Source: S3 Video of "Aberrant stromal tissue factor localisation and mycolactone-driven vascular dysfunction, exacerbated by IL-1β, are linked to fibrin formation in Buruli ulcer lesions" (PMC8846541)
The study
Buruli ulcer is a skin disease caused by Mycobacterium ulcerans, which makes a lipid-like toxin, mycolactone. The toxin acts on the Sec61 translocon, which carries many secreted and membrane proteins into the endoplasmic reticulum. The authors examine vessels in patient skin biopsies and test the toxin on cultured human endothelial cells, including how well a cell layer holds back a large fluorescent dextran.

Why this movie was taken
It accompanies the permeability tests and follows the shape of the cells over time. Primary human dermal microvascular endothelial cells (HDMECs) were exposed to 10 ng/mL synthetic mycolactone. Companion movies show untreated cells and cells given DMSO (the solvent, 0.02%), IL-1β or LPS. Single brightfield view, no fluorescent marker, taken in an incubator microscope. Stated interval 30 min; the printed clock runs from 00min to 23h:30min. The file has about 95 frames, more than that interval would give, so the time per frame is unsure. Ruler at bottom left is in µm, marked to about 600.

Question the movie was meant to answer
Does the appearance of the endothelial cells change during about 24 h with mycolactone, and if so, how and when?

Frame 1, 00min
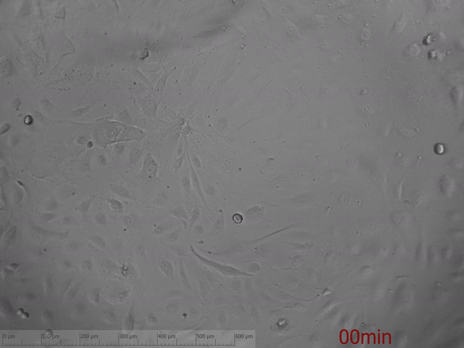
Dermal microvascular endothelial cells normally line small skin vessels as a sheet one cell thick. Adherens junctions built on VE-cadherin, together with tight junctions, hold neighbours together, while integrins anchor each cell to the matrix beneath. Many of these adhesion proteins, like much of the matrix and the enzymes that build surface glycans, enter the secretory pathway through Sec61. Mycolactone blocks that entry, so existing proteins should be lost as they turn over without replacement. The experiment therefore probes how long the cells can keep their shape and contacts on the stock they already have, and a delayed effect would fit that mechanism better than an immediate one.

At the start the cells are well spread and form what looks like a largely continuous layer. Most are so thin that they scatter little light, leaving only oval nuclei, some with visible nucleoli, and faint borders. Some cells are already elongated, including a spindle-shaped one roughly 170 µm long, so elongation alone cannot later be credited to the toxin. The few round, refractile cells are probably dead, loosely attached or dividing. Brightfield cannot show whether junctions are sealed, and poor focus toward the edges limits judgement of confluence there.

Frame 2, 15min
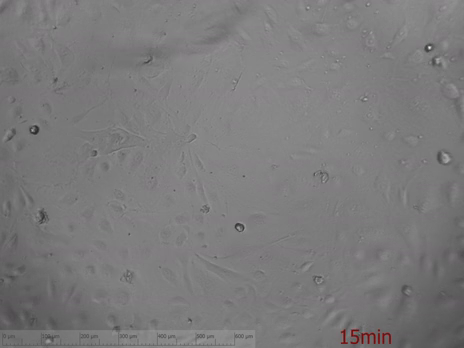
The monolayer has largely kept its architecture through the first quarter hour, as expected if the cells still hold most of their existing adhesion proteins. Neighbouring nuclei keep their arrangement, and no gaps or coordinated retraction are visible. The whole field has shifted together by about 20 µm, so that displacement is not migration.

Individual cells may be adjusting their edges. The prominent spindle cell looks broader and fainter, which could mean it has flattened against the matrix, and the large polygonal cell keeps its taut, probably actin-supported borders with slightly altered outlines. Actin and Rho-GTPase activity can remodel edges this fast without new secreted protein, but a focus change could also explain the softer contrast.

A few rough, granular bodies now sit among intact cells. They may be blebbing cells or dead cells and clumps that settled after handling; their scattered appearance this early is weak evidence for a toxin effect.

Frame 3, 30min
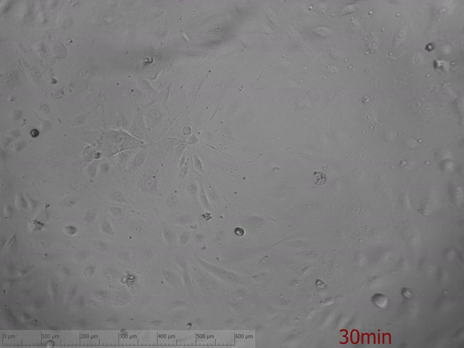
The endothelial layer is still holding its spread form at half an hour, and the changes are confined to single cells. Nuclei keep their arrangement and the large polygonal cell and the long spindle cell remain anchored, so there is no sign yet that integrin or junction support is failing. This fits the idea that existing adhesion proteins are still sufficient.

One cell in the left part of the layer now stands out as a compact, high-contrast oval where only a faint nucleus-like outline lay before. It has probably rounded up, either to enter mitosis or by retracting; a daughter pair or later respreading would favour division. Toward the lower right, a larger smooth body, roughly 40 µm across, now stands where only a blurred, flat outline lay at 15min, so it too is probably a cell rounding up in place. A bright round body near the right edge has gone and was probably loose.

The granular bodies stay near their places, and one has changed outline, which suits blebbing of a dying attached cell or a shifting clump. None of this is yet specific to mycolactone.

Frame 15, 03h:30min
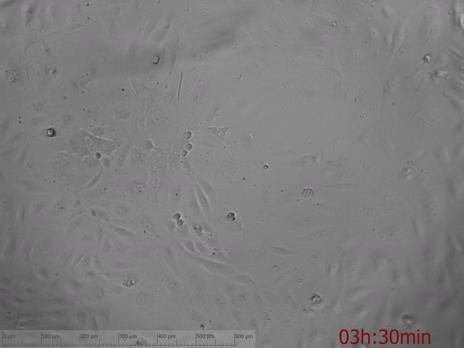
The endothelial cells have been dividing and crawling since the first hour, and the layer shows no coordinated retraction. The compact oval cell seen at 30min was two small round cells at 45min and had flattened by 1 h. The larger smooth body was also a rounded cell: at 45min it had split three ways, probably a multipolar mitosis, and its products were flat by 1 h. Later, a cell with a bar-like chromosome plate at 1h:30min was two cells by 2 h, and another round cell split by 2h:45min. Each respread within about half an hour, so integrin adhesion is working.

The large polygonal cell has travelled roughly 50 µm while a small fixed particle stayed put, so this is real crawling, powered by actin and adhesion turnover. Below it, several cells have become more sharply outlined spindles. They could be narrowing as contacts loosen, or simply migrating, as HDMECs do without toxin.

Two touching pairs of small round cells now stand near the spindles. The lower pair came from one round cell at 3h:15min, so these are daughters. The upper two are only neighbours: one has been round since 30min and the other appeared near 3 h.

Movement, division and spread shapes suggest existing adhesion proteins still suffice, so any effect on shape remains subtle.

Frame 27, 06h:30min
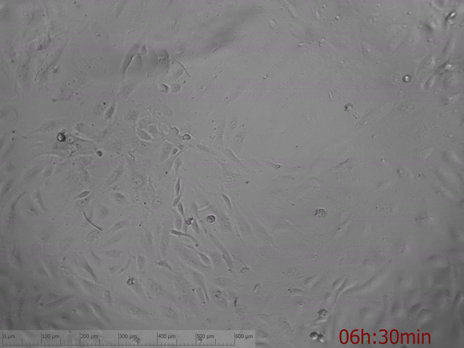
The endothelial cells are still completing division, so up to this point the toxin has not stopped cells already committed to mitosis. Near the large polygonal cell, one cell rounded by 4.5 h, showed a bar-like chromosome plate at 5 h, was split by a cleavage line by 5.5 h, and its daughters were flattening by 6 h. Another round pair at 4 h was flat by 4h:15min, and oval or round cells nearby became pairs at 5 h and 6 h, all of which requires working integrin adhesion. The lower pair from 03h:30min had flattened by 3h:45min, confirming daughters. Of the two upper round bodies, one is still round and the other has shrunk, so they are probably dead or dying.

More cells now look slender and high-contrast, including a chain of narrow cells joined end to end where broader spindles lay. Some are probably recent daughters or migrating cells, but gradual loss of adhesion or matrix proteins could also be narrowing them. The large cell has become less distinct, with long, taut edges, yet it remains spread. Any shape effect is therefore beginning patchily at most, without general detachment.

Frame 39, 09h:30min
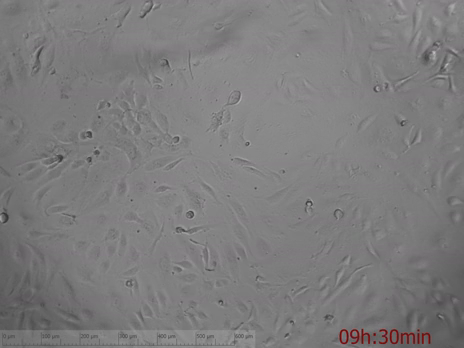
The endothelial cells are still dividing, crawling and re-adhering after nine hours, so their remaining adhesion machinery supports repeated changes of shape. In the lower left of the layer, a round pair at 9 h was replaced by flat cells within half an hour. To the right, a round cell at 8 h gave way to two adjacent elongated cells by 8.5 h. Above the large polygonal cell, two neighbouring cells rounded around 7 h to 7h:15min, and their daughters were flat shortly after 7.5 h. These sequences all fit daughters respreading. In other cell types mycolactone arrests the cycle in G0/G1 (PMC4504485), but cells already past that checkpoint might still divide.

The chain of narrow cells had dispersed by about 8.5 h, with broader cells now nearby, so I should not have treated its slenderness as a possible toxin onset. A thin, evenly wide rod about 70 µm long, which appeared abruptly at 5h:45min and folded to a hook at 8 h, shows no nucleus and is probably a stray fibre pulled about by the cells rather than a retracting cell. Sharper spindles toward the upper and lower right could be migrating or losing contacts. There is still no layer-wide retraction.

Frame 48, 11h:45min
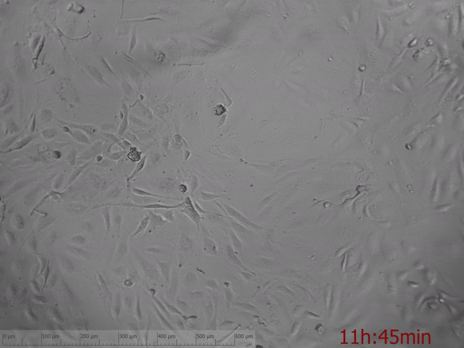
The endothelial layer is now both dividing and losing individual cells. Near its upper centre, an oval cell rounded by 10 h, became a touching pair at 10h:15min and had largely flattened by 11 h. Round cells near the upper edge and to the right also became pairs, so mitosis continues after ten hours of toxin.

Two cells instead look apoptotic. In the crowded left group, a grape-like cluster of blebs appeared by 10 h and condensed into a rough body that never respread. The granular cell beside the first dividing pair stayed attached until about 11 h, then blebbed and shrank within 45 min. Prolonged Sec61 blockade can trigger a lethal stress response in other cells, but two deaths could also be background loss.

Below the left cluster, one cell stretched into a spindle over 200 µm long, meeting a taut, branched neighbour. Such extension needs working adhesion; it may reflect migration or thinning contacts. Most neighbours remain spread, so layer-wide retraction is still absent.

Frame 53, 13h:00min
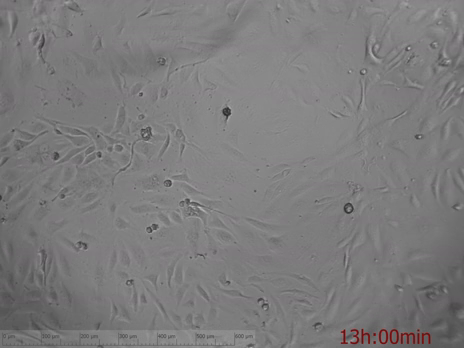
The endothelial layer is still renewing itself, while a few thin cells give up their stretched shape. In the crowded left group, a cell round at 12h and 12h:15min was a pair by 12h:30min, and its daughters had flattened by 13h. A second division, right of centre, left two adjacent elongated cells on the same schedule, so integrin adhesion still supports rapid respreading. A round cell below the long spindle became two small dark bodies only at 13h, which could be daughters or fragments.

The spindle over 200 µm long shortened steadily. Its branched neighbour stayed taut until 12h:45min, then contracted within 15 min, with round blebs at its edge, suggesting that myosin tension overcame its adhesions, perhaps as death began. To the right, a rough round body appeared beside a thin, branched cell that had retracted, possibly the same cell. The earlier dying cell near the upper centre condensed further.

Losses may be rising, but neighbours remain spread.

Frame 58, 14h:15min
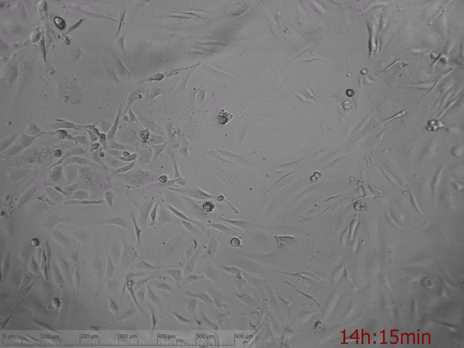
The endothelial cells are still dividing, but apoptosis is now claiming more of them. The branched cell that contracted at 13h became a grape-like cluster of blebs by 13h:30min, pulled away from a trailing remnant, and was a compact ball by 14h. This sequence fits caspase-driven actomyosin contraction and supports reading its collapse as the start of death. Near the upper centre, the condensed dying cell has broken into a rough cluster.

By contrast, the two dark bodies I could not classify at 13h flattened within half an hour into a spindle and a branched cell, so they were daughters with working adhesion. A new touching pair right of centre may be another division.

In the upper right, a long thin cell rounded and gave way to two compact bodies that have not respread; death or slow division could explain them. Several surviving daughters and neighbours now look slender, but most of the layer remains attached. Deaths this early would be unusual for the toxin alone: in other work on dermal endothelial cells, a similar dose caused no significant loss of viability within 48 h, and late apoptosis rose from day 3 (PMC4504485). Background loss is therefore a serious alternative.

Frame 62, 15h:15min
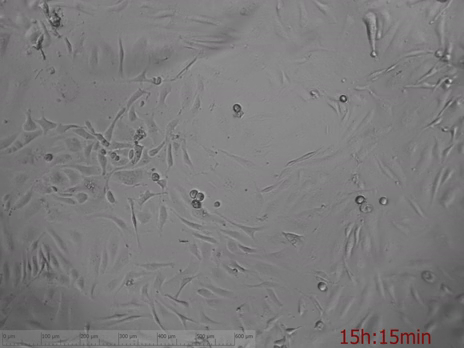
The endothelial cells keep entering and finishing mitosis after fifteen hours of toxin, even as neighbours die. Below the crowded left group, beside the compact ball left by the dead branched cell, a spindle drew in to an oval by 14h:45min, was round by 15h and a touching pair by 15h:15min. The small round body nearby is probably a bleb shed during that earlier death, since it has stood beside it since 13h. This shows a stretched cell releasing its contacts to divide, so retraction alone does not signal death. A left-group cell also split by 15h, and the pair right of centre flattened into slender cells, confirming division and working adhesion.

Apoptosis probably continues elsewhere: an oval cell in the upper left became a rough, blebbed cluster, while the upper-centre one condensed further. In the upper right, one of the two compact bodies flattened by 14h:45min while the dark one stayed round, and a long cell shortened into a club with a round tip. To the right, a branched cell contracted into a dark, round body. Many survivors look narrow, with more space between them, consistent with weakening contacts, but migration and division also open gaps.

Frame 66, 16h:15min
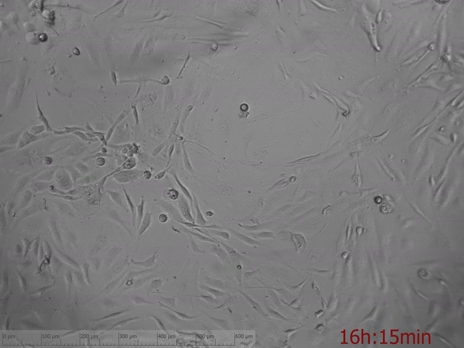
The endothelial cells still divide and respread, but thin cells are increasingly failing to hold their stretched shape. The touching pair below the crowded left group became ovals by 15h:45min and spindles by 16h, confirming daughters with working integrin adhesion. The dark ball beside them, the remains of the branched cell that blebbed at 13h:30min, never respread and now looks pitted, as expected of a dead cell that stays loosely attached. Toward the lower right, another round cell split by 15h:30min and had flattened by 15h:45min. Inside the left group, a flat oval cell has just rounded up, perhaps to divide.

Above that group, a spindle about 100 µm long collapsed to roughly 40 µm between 15h:45min and 16h. Beside the blebbed cluster, one cell drew in to a swollen, pitted body on a long tail. Both suggest actomyosin tension exceeding anchorage, though normal tail retraction is possible.

Along the group's upper edge, polygonal cells narrowed into a cord, as if attachment to the substrate were weakening while neighbours still held together; migration could do the same. The wider layer remains attached.

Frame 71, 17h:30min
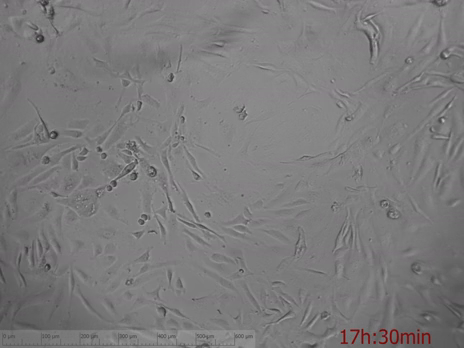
The endothelial cells are still dividing while apoptosis takes apart the weakened cord, so attachment is being lost cell by cell. At the left group's upper edge, one cord cell became a blebbed cluster by 16h:30min and a compact ball by 17h, a sequence that fits actomyosin contraction during caspase-driven death. Its cord then broke up, although neighbours there remain flat, so local death explains part of that narrowing.

Below the left group, a round cell split by 16h:45min and its daughters had flattened by 17h:15min, so integrin adhesion still works in some cells. Inside the group, the cell that had rounded at 16h:15min also split by 16h:45min. Two cells round at 17h became pairs by 17h:15min and 17h:30min and have not yet respread; the later pair probably came from a spindle that had just drawn in. The pitted ball of the dead branched cell lies apart from it, still single.

Not every collapse lasts. The spindle above the group had re-extended to about 75 µm by 16h:30min, and the swollen, tailed cell blebbed at 16h:45min yet seems to be a spindle again by 17h:30min. Near the upper centre, the dying cell lost its smooth round part. Survivors still cover much of the field, many of them slender, probably through weakening contacts as well as migration.

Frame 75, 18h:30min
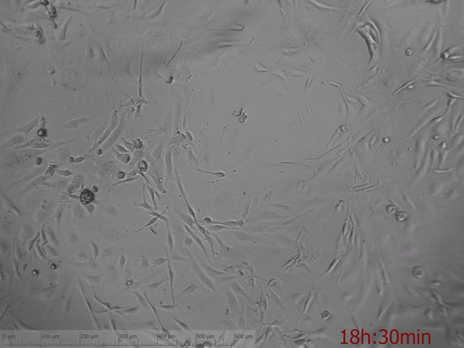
Apoptosis is now taking a broad, flat cell as well as thin ones, so a spread shape no longer means that a cell is secure. In the left group, a granular cell roughly 100 µm across collapsed into a dark, blebbed mass within 15 min, then compacted by 18h:30min into a ball near 35 µm, still tethered by thin fibres. So fast a collapse fits caspase-driven actomyosin contraction tearing most adhesions loose, rather than slow adhesion loss alone. Two neighbouring spindles probably follow: one blebbed at 18h:15min and seems to have become a round body, and another broke into a rough cluster by 18h:30min.

Division nevertheless persists. Below the group, a polygonal cell rounded by 17h:45min, split by 18h:15min and had flat daughters by 18h:30min. The lower pair from 17h:30min stayed compact until about 18h, then probably respread into slender, branched cells, slower than earlier daughters. Survivors thus vary widely in how long they cope.

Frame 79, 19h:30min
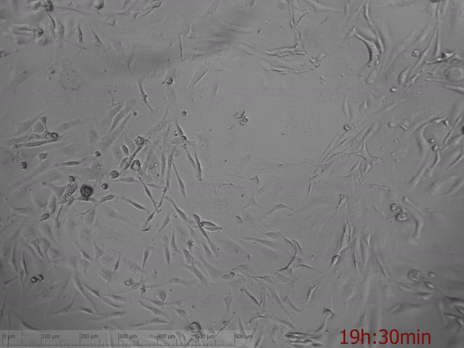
Apoptotic bodies are persisting while surviving endothelial cells keep remodelling, many of them into narrower shapes. The collapsed broad cell in the left group has stayed a dark, pitted ball for an hour without respreading, which supports death rather than transient rounding, and flat cells still move around it.

I was too quick to call the nearby rough cluster at 18h:30min a death: within 15 min flat and spindle-shaped cells occupied its place, so it may have respread or floated away. Below the group, another cell looked rounded at 19h and was oval by 19h:15min, another reversible change. The two round bodies farther down came together from a distance, so their touching is not division.

Above the group, a spindle's long process withdrew, leaving a cell roughly 85 µm long, and the long thin strand below gave way to short spindles. This fits tension outlasting weakening adhesion, or ordinary migration. Most cells stay attached, but broad, polygonal shapes are now uncommon among the distinct ones.

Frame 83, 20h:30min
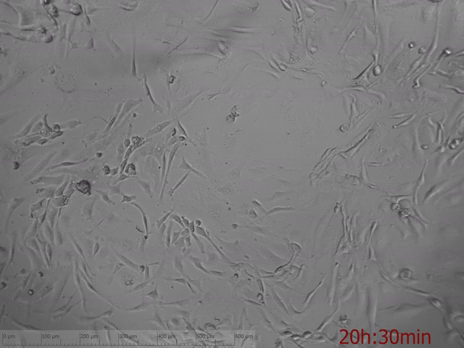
The endothelial cells are losing stretched shapes faster than attachment, so the layer is narrowing and opening rather than peeling away. Below the dark apoptotic ball, a long-tailed spindle shortened into a small triangular cell by 20h, then tore free by 20h:15min, leaving its thin tail on the matrix. Myosin pull probably outlasted the rear adhesions; migrating cells also shed tails. A neighbouring cell did the opposite, becoming a curved spindle about 100 µm long with a dark bead at its tip.

Farther down, a round cell present at 19h:45min and 20h flattened into a small angular cell by 20h:30min. Integrin adhesion therefore still supports respreading, though I cannot see a sister cell to prove division. Nearby spindles gathered into a tight cluster, and to the right a broad, branched area gave way to narrow cords. Weakening matrix contacts could favour both, as could migration.

The dark ball has not respread, and the two touching round bodies separated again, confirming they were loose neighbours rather than daughters.

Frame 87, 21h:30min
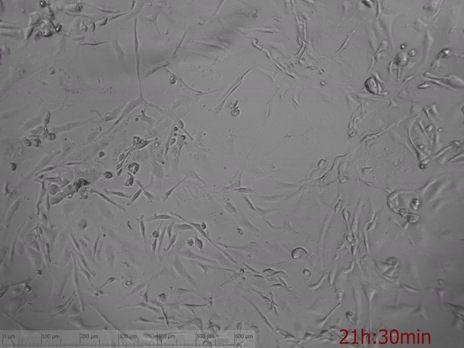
The endothelial cells are still dividing, extending and rearranging, but more of them are giving up their spread form abruptly. Toward the upper middle of the field, a cell round at 20h:45min was a dumbbell-shaped pair at 21h and flat by 21h:15min, a clear division with rapid respreading. In the upper right, a triangular cell stayed taut, with a long pointed process, until 21h:15min, then became a compact body about 40 µm long by 21h:30min. Toward the lower right, a hooked cell became smooth and round just as fast. Contractile collapse fits the speed, but neither shows clear blebbing, so mitotic rounding remains possible.

The dark ball in the left group has become a rough, elongated mass, probably a dead cell breaking up, though neighbours crowding over it could contribute. Farther right, narrow cords now bow around bare-looking spaces, as if tension runs through cell chains pinned at few points.

The tight cluster I linked to weak matrix contacts has spread into separate spindles, which suits migration better. Below it, a cell round at 21h was flat at 21h:15min beside a neighbour already there, and both have since drawn in to compact bodies, so they need not be daughters. Above the left group, a thin process now spans roughly 200 µm, so some adhesions still bear tension.

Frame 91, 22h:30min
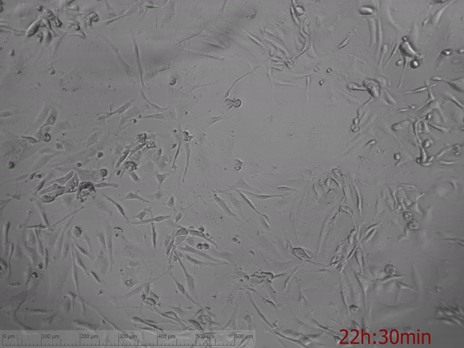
The endothelial layer is now opening where tension runs through thin cell chains, because individual links give way. To the right, a chain pulled straight over nearly 300 µm at 21h:45min had parted by 22h. Its lower end drew back into a ring-like cluster, while its upper part became a branched cell and then mostly disappeared as a distinct strand. Myosin tension probably exceeded a junction or anchorage weakened by lost adhesion proteins, although migrating cells also break bridges. The 200 µm process above the left group separated from its lower neighbour in the same 15 min.

Two roundings I linked to contractile collapse were reversible, or partly so: the lower-right hooked cell re-extended long processes, and the upper-right body became oval, apparently with processes. Working adhesion therefore persists in some cells. Below the spindle cluster, however, a compact cell that was round at 21h:45min was a touching pair at 22h, and a compact pair still stands there, so daughters are probably slow to respread. Farther right, another cell contracted into a dense body on a thin tail, with round bodies beside it, probably early death. In the left group, the dark mass is compact again, weakening my breakup reading.

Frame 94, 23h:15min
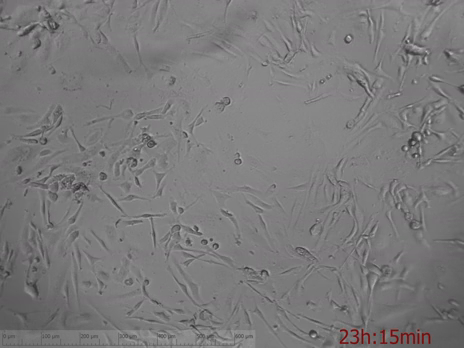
The endothelial cells are still splitting between recovery and collapse as the record nears its end, leaving a thinner, more open layer rather than a detached one. Near the upper centre, a thin cell had stretched about 140 µm, its tip ending beside the lobed remains of the cell that blebbed around 11h:30min; it thinned by 23h and had withdrawn by 23h:15min, leaving bare-looking space. Tension probably outlasted a weakened anchorage, though a migrating cell could also withdraw its tip.

To the right, the oval body flattened by 23h into elongated, fanned cells, so some integrin adhesion still supports respreading. The dense tailed body I called early death now has a broader outline and several short processes, which weakens that reading. Beside the cords farther right, dark round bodies gathered by 23h, suggesting apoptosis or trapped loose cells.

In the left group, the dark mass is rough again and its pitted neighbour has become granular, probably continuing death. The compact pair below the spindle cluster has separated by about 30 µm and still has not respread, whereas earlier daughters flattened within 15 to 30 min. Failing adhesion in late daughters would explain this, as would death.

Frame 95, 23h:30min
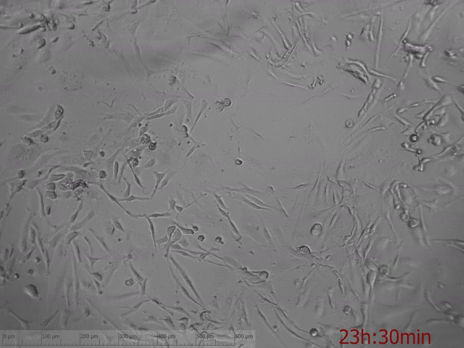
The endothelial cells end the record still dividing, and still breaking and remaking contacts. To the right, the granular elongated cell parted from the beaded strand below it within 15 min. The strand, about 100 µm long, now ends at a small pale cell beside it, while its former round tip stayed behind. This fits myosin tension breaking weak links, though crawling cells could also have swapped partners. The granular body contracted into a crescent, and a smooth neighbour curves over it with a taut process of roughly 80 µm, so some adhesions still bear load. Above them, a cell that was round at 23h:15min is now two bodies, probably a last division.

The dark round bodies beside the far-right cords have scattered, leaving one smooth ball and one rough body, so several were probably loose or briefly rounded cells rather than a group dying in place. The separated pair below the spindle cluster has drifted farther apart without respreading.

Over 23.5 h, a mostly spread layer became thinner and more open, through gradual narrowing, scattered deaths and broken tethers despite continued division. The solvent companion keeps a flat sheet over the same hours, so this is more than culture time. Delayed protein depletion would fit, but the companion deposited as IL-1β shows this same footage, so the movies alone cannot assign the cause.

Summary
Dermal endothelial cells stay flat by balancing actomyosin tension against integrin anchorage and VE-cadherin junctions. Many of these adhesion proteins enter the secretory pathway through Sec61, so blocking it should weaken the cells gradually as existing proteins turn over.

The layer began mostly spread, with a few spindle cells, and showed no coordinated change in the first hours. Cells were dividing by 45min, one of them three ways, and crawling by 3h:30min; division continued through the record. Slender cells were patchy and partly reversible at 9h:30min. Probable apoptosis appeared from about 10 h and recurred after 13 h, when a taut branched cell contracted, blebbed and left a ball that persisted. By 15 to 16 h many survivors were narrow, some joined in cords, with more open space between them. A broad cell collapsed within 15 min before 18h:30min. From 20 h, tails tore and cell chains parted, yet other cells re-extended. At 23h:30min the layer was thinner, more open and still largely attached.

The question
Yes, the cells' appearance changes, gradually and unevenly. The share of the field with sharp outlines, a rough measure of narrow or raised cells, rose from about 5 to 7% in the first 3.5 h to 12% at 9h:30min, 17% at 15h:15min and 24% at 23h:30min. In the solvent movie it rose from about 5 to 12%, in the untreated one from about 3 to 6%, and both layers stayed flat. Relative to its start, this movie overtook the solvent movie after about 8 h, and the change was plain by 15 h, with no sharp onset. This matches other mycolactone work on these cells: elongation after 8 h, and a length-to-width ratio doubled in 16 h (PMC11801798).

The movie answers the question only partly. The file deposited as the IL-1β movie is the same footage, frame for frame, so its treatment label is uncertain: the timing supports mycolactone but does not exclude IL-1β. There is also one field per condition, and brightfield may miss very thin cells in apparent gaps and cannot show junction sealing.

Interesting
1. Cells divided from the first hour to 21 h clearly, and probably at 23h:30min. Brief roundings were about as frequent as with solvent for the first 8 h. In other cells mycolactone arrests the cycle in G0/G1 (PMC4504485), so cells past that point may finish, some may escape, or the label may be wrong. Most daughters flattened within 15 to 30 min, but a pair formed at about 22h never did, a hint that late adhesion fails. Counting mitoses and respreading times against DMSO, with a cell-cycle reporter, would test this.

2. Neighbours had very different fates: some collapsed and blebbed while others divided. Single cells also collapsed in the solvent and untreated movies, and dermal endothelial cells at a similar toxin dose kept their viability for 48 h in other work (PMC4504485), so early deaths may be partly background. Live caspase and ATF4 reporters, plus cells expressing mycolactone-resistant Sec61α, could test it.

3. Long tethers and chains often broke or withdrew within 15 min, around 22 h for example, and cords formed earlier. Cell contacts may sometimes outlast matrix anchorage: in mycolactone-treated HDMECs, fibronectin fell by over 75% in 4 h and integrin β1 to about 45% at 24 h (PMC11801798). Confidence is low to moderate, since migrating cells also shed tails and break bridges. Traction-force imaging with labelled VE-cadherin and integrin, myosin inhibition, or added matrix could separate these explanations.

